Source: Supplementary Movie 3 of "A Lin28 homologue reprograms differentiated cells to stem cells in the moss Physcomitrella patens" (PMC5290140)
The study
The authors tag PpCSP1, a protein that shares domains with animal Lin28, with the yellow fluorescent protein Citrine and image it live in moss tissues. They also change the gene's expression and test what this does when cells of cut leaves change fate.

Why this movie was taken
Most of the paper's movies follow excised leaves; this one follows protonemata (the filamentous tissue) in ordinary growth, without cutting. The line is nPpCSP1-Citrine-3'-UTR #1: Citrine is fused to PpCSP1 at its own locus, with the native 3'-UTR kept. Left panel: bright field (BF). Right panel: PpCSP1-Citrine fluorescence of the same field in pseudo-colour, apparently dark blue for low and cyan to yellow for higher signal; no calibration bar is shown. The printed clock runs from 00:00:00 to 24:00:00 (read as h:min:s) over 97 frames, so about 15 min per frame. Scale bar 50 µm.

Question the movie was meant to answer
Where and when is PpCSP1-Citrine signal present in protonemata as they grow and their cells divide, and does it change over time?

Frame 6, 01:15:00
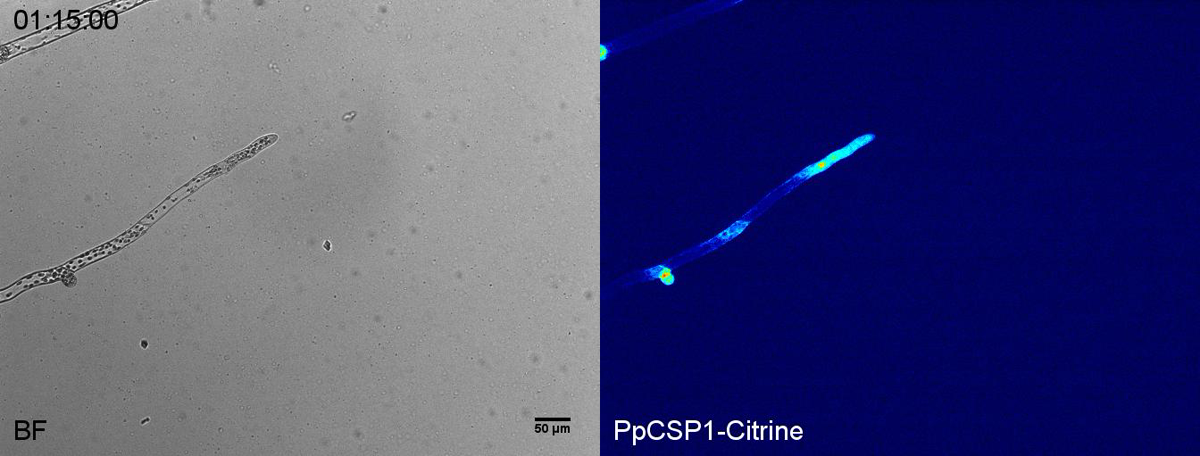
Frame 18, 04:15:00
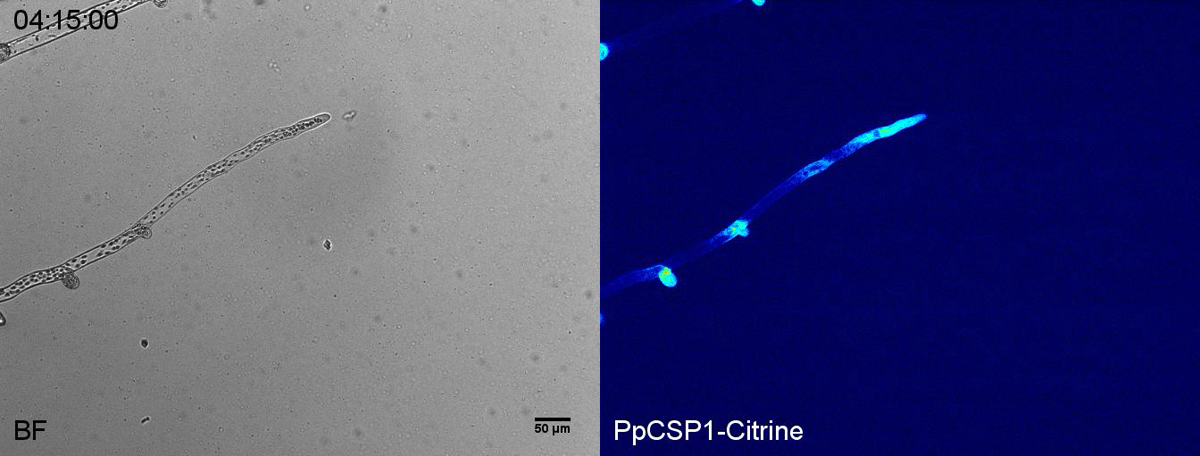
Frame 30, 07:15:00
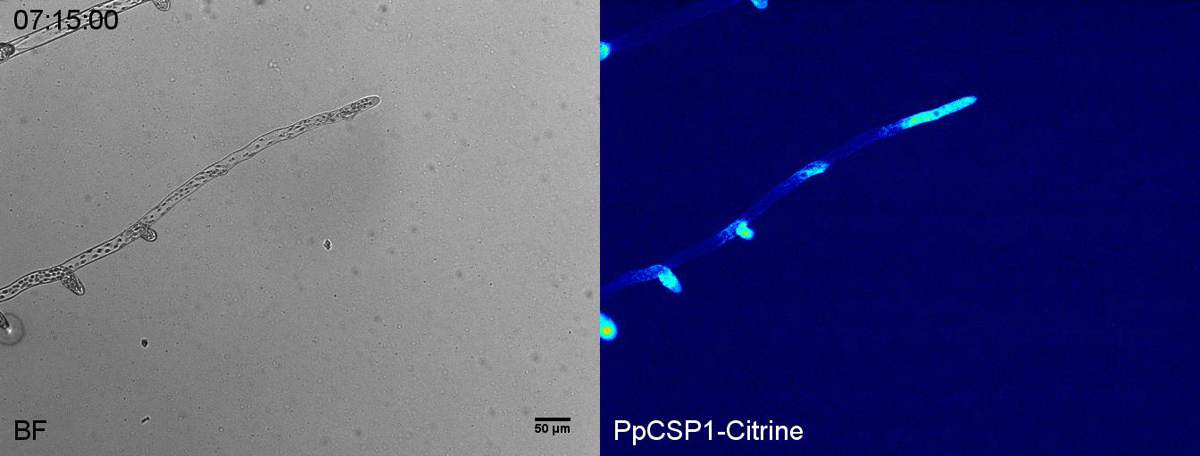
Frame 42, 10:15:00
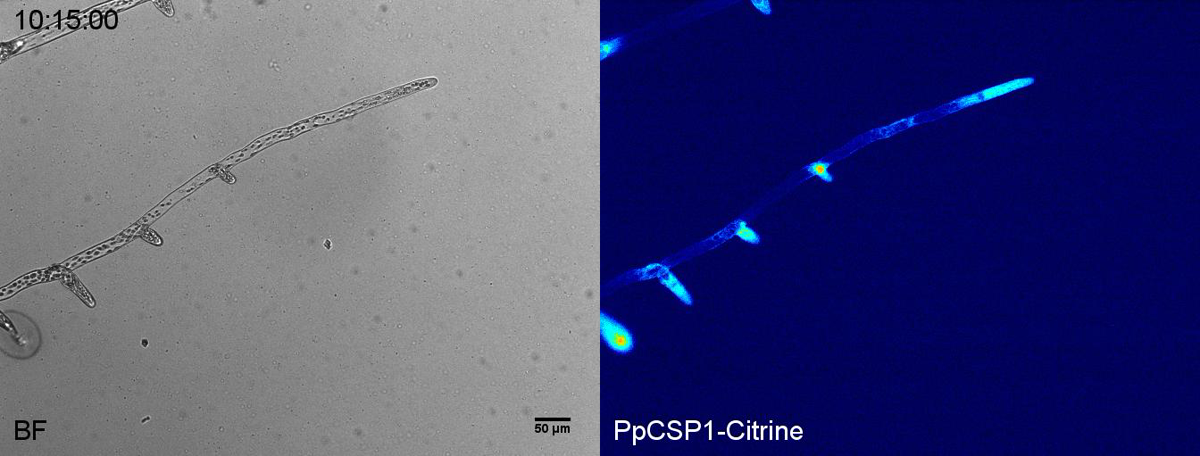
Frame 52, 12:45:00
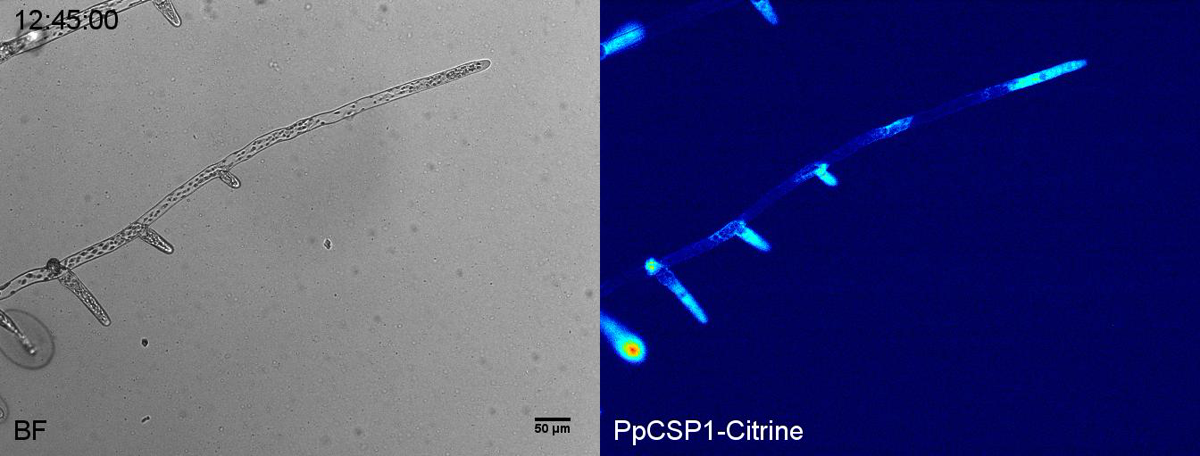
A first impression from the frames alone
Division may follow length added rather than elapsed time. The first branch takes about 14 h from the probable cutting off of its initial (near 00:45) to its first filament division (near 14:45), then about 7 h to the second (near 21:45). By rough measurement on the contact sheets against the scale bar, its apical cell adds about 110 µm in each of these cycles. The main tip adds about 145-155 µm in each 5-5.5 h cycle. The second branch also shows its first division spot at 18:30, when it is about as long as the first branch was at its division. A halved cycle with similar added length would fit a size-linked (adder or sizer) trigger, with faster growth shortening the cycle. The third branch is a caution: it reaches similar or greater length by 24:00 with no clear division spot in the frames shown.

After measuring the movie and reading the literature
Moss branch divisions: length trigger not shown
In one moss side branch the tip cell added about the same length in a 14-hour and then a 7-hour division cycle, but two of its three sister branches do not fit one fixed length, so this single movie does not show that cells count length rather than time.

Do moss tip cells divide after adding a set length or after a set time? The deciding test, changing growth speed, was not done, and no mechanism is tested here. I could only compare cells that happened to grow at different speeds in one movie.

The reader's numbers for the first branch hold. It is cut off near frame 4-5 and divides at 60 and 88: about 14 h then 7 h, adding 116 and 114 µm. That is one of one branches with two complete cycles. The main tip divides at frames 7, 29, 51 and 71, every 5.0-5.5 h, adding 144-164 µm. Because it grows steadily, its three cycles cannot separate length from time.

The sister branches test the idea best. Branch 2 takes 13.1 h and adds 108 µm. It and branch 1 are the only two of four first cycles seen end to end, and they agree within about 7% in both time and length, so they favour neither rule. The other two speak against a common length. Branch 3 has added more than 124 µm in 13.5 h with no septum. A branch at the top edge divides when only 90-100 µm long. Its birth is inferred from a brightness peak at frame 18, giving about 13 h; the length limit does not depend on that. Both are slightly out of focus, and branch 3 exceeds branch 1's increment by only about 7%, so this counts against a length rule without closing the case.

One size threshold does not fit: lengths at division run from about 95 to 256 µm, and branch 1 itself goes from about 122 to 168 µm. A fixed clock does not fit branch 1 either, since its cycle halves. Three subapical cells, whose segments no longer lengthen, divide 9-10.5 h after birth.

The ordinary reading is that young branches accelerate (branch 1 from 2 to 19 µm/h) and cycle rate rises with growth as the cell changes state. The link to chloronema and caulonema identity is inference.

No other movie gave a usable test; one rough leaf filament, about 80 µm in 10-11 h, also disagrees with a fixed 110 µm. The paper plots cycle duration, about 270 min, but I found no lengths in the passages read; the main figures were not opened. The nearest paper opened shows caulonema division rate changing with little change in cell length (PMC4049778). The branch 1 measurement stands; the length-trigger claim is not supported.

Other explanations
1. Adder, about 15%. For: branch 1 (+116, +114 µm; 1 of 1 branches with two cycles), branch 2 (+108). Over all complete cycles length varies about 2-fold, time about 2.8-fold. Against: top branch <=100, branch 3 >124 undivided, main tip 144-164 µm; at best the increment would differ by cell type.

2. Sizer with one threshold, <5%. Against: length at division about 95, 118, 122, 168 and 230-256 µm.

3. Fixed timer for each cell state, about 15%. For: first branch cycles 13-14 h, main tip 5.0-5.5 h. Against: branch 1's next cycle is 7 h; two of the four first cycles are inferred or unfinished; branch 3 may run much longer.

4. Measurement artefact making the branch differences, about 5-10%. Tilt could foreshorten the top branch, but 100 to 124 µm needs nearly 40 degrees, which should blur it more than seen. Drift is small and the base was subtracted.

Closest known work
PMC4049778 (opened in passages), nearest: strigolactone changes caulonema division rate (about 2.2 versus 2.9 cells per day in the dark) with little effect on cell length. Same: division rate varies while cell length stays near constant. Differs: population means, no birth-to-division tracking. Left as new: single-cell lengths and times for one branch over two cycles and its sisters.
PMC5290140 (source, opened): cycle duration only.
PMC9807217 and PMC10017697 (not opened; search abstracts): growth of chloronema and caulonema, and cell-cycle regulators.
Two searches found no adder-versus-timer test in moss protonemata; the search was thin.

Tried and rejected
Exact intensity from pseudo-colour: poor fit to jet (mean distance 38), so only peaks and summed RGB were used. Lower-left branch: base off screen, too blurred. Main tip after frame 74: leaves frame. Automatic branch 1 tip after frame 88: fails, not used. Branch 3 peak near frame 74 as a division: no septum later.

